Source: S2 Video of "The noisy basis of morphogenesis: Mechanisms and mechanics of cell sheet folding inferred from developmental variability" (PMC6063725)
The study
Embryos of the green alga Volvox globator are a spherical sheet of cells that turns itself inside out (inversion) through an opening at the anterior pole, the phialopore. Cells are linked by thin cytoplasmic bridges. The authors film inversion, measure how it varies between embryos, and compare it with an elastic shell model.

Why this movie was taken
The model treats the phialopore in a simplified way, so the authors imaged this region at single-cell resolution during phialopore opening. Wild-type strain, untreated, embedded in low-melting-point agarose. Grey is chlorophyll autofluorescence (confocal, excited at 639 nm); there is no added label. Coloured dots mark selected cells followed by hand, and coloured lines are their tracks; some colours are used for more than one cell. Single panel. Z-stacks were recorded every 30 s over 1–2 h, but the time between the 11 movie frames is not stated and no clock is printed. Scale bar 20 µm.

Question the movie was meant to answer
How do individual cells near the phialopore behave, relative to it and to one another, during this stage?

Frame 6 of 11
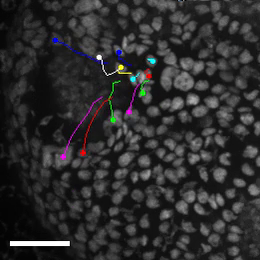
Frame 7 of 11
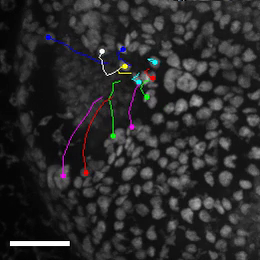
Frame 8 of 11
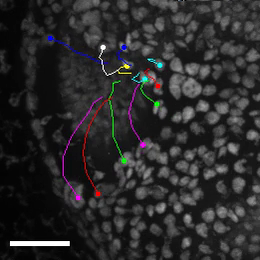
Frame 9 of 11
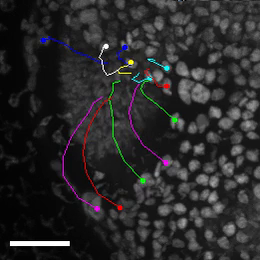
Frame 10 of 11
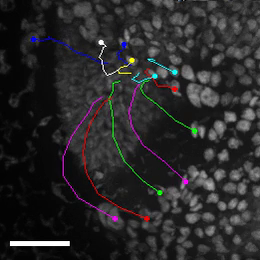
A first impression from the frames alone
Flank margin holds near-constant total length while its internal spacings redistribute. Seen: the summed spacing along the four cells rises to roughly 28-30 µm by frames 6-7, then stays near 29-31 µm while the whole hole keeps widening. Within that length the longest interval shrinks from about 15 to 11 µm and the leading interval grows from about 7 to 12 µm, so spacings become more even. Inference: the chain may have reached a bridge-limited length, with tension equalising inside it and further opening taken up at the splits. Several unmarked cells lie within these intervals, so this is not the length of single bridges.

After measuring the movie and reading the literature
Flat rim length partly reflects a shifted marker
As a Volvox embryo's opening widens, four marked rim cells seem to stop spreading apart, but two of the four markers slip relative to the cells and the view is flat, so this one movie does not show that the rim reached a fixed length, although the gaps between the cells do become more even.

Three tests that the claim needs could not be run: rim length in 3D, bridges or tension, and a second embryo. Everything below is one four-cell chain in one embryo, in projection.

When a Volvox globator embryo turns inside out, cells around the phialopore spread apart to let the sheet pass. The first reader saw four marked cells on the fastest flank stop spreading after frame 7 while their gaps evened out, and suggested a chain at its bridge-limited length.

On the dots this is correct: the sum climbs from 15.4 to 30.0 µm by frame 7 and then stays at 28.8-30.7 µm while the hole keeps opening.

Two of the four dots, however, slip late. Image matching agrees with the dots in 22 of 25 steps; the three exceptions are the right magenta dot at frames 9-10 and the left green dot at frames 9-10 and 10-11. The magenta dot passes from a rounded cell to a thin neighbour, also visible in Fig 10. On fixed cells the sum is 30.2, 30.2, 32.7 and 35.6 µm in frames 8-11. With realistic placement error, a trend as flat as that of the dots is seen in 1.4-6.9% of simulations, so the late rise is likely but rests on two steps.

Some results go the other way. The part of the chain that does not use the magenta dot has no net rise over frames 7-11 (24.4 to 25.5 µm), although it dips to 20.9 between. The evening of the gaps also survives on fixed cells. Slipped dots therefore do not explain everything.

Tilt may explain more. The leading cell lies near the embryo edge, and its image widens along the chain in frames 9-11 in 5 of 7 thresholds, much as the leading gap does; two thresholds disagree, and a shape change would look alike.

Hence a plateau to frame 11 is not established and a bridge limit is not supported. A pause in frames 7-9 and more even spacing are seen; their cause is untested. Cell rearrangement, which the authors describe in words and in Fig 10, is one candidate. The nearest paper I opened, on the same species, already proposes that cells and bridges stretch to a maximum, but before opening, with rearrangement at the rim afterwards. What is left as new is small.

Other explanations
1. Bridge-limited chain with equalising tension (first reader): about 7%. For: dot sum level to about 2 µm over f7-11 (28.8-30.7); M1-R1-L has no net rise; spacings even out on fixed cells. Against: the fixed four-cell sum rises in f9-11; M1-R1-L dips to 20.9 and returns to 25.5 rather than holding; unmarked cells lie within intervals; no bridge is visible. Evenness alone does not measure tension.

2. 3D arc length keeps rising under tilt: about 50% as a contributor. For: gauge in 5 of 7 thresholds, position near the embryo edge. Against: 2 of 7 thresholds; edge circle fits unstable; a shape change is not excluded.

3. Cell rearrangement at the rim shortening R1-L (16.7 to 12.4-13.5 µm) while neighbouring gaps open: about 50%. For: survives fixed landmarks; authors report rearrangement here. Against: no neighbour exchange was followed by me; foreshortening changes are also possible.

4. Random jitter alone: about 5%. Simulated 0.33-1.0 µm jitter gives 0.5-1.9 µm error in the sum, but does not give a lasting move from Q to S.

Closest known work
PMC3324393 (opened), type B inversion in V. globator. Same: says disc-shaped cells and bridges are 'stretched to their maximum length', after which further tension opens the phialopore; rim cells and bridges appear passively stretched; widening also seems to need cell rearrangement. Differs: places the length limit before opening and in the anterior sheet; no plateau of rim length in the passages read. Left as new: only an untested pause and evening of spacings in 1 four-cell chain.

PMC6063725 (opened): same movie; rearrangement in words, no lengths.

PMC5062935 (passages opened), Pleodorina: no peripheral stretching observed; bowl-shaped sheet.

PMC4685841 and PMC7616142 (not opened, search hits): elastic shell theory of inversion.

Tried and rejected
Embryo-edge circle fits for tilt: radii 40-868 µm, not used. First version of this finding as wholly a dot artefact: narrowed, because M1-R1-L has no net rise and the evening survives fixed cells. Chain ended on S: 25.7, 25.1, 26.9, 29.1 µm in f8-11, also rising late. Window comparison: 4 of 4 other three-gap windows from B1 to C1 lengthen over f7-11 (14-80%), but they overlap and use the dots, including the slipped ones. Nine-dot polygon: area 111 to 2357 µm², perimeter 54 to 199 µm, so the hole keeps opening. Six literature searches gave no report of a rim-length plateau. Frame interval unknown, so no rates in minutes.

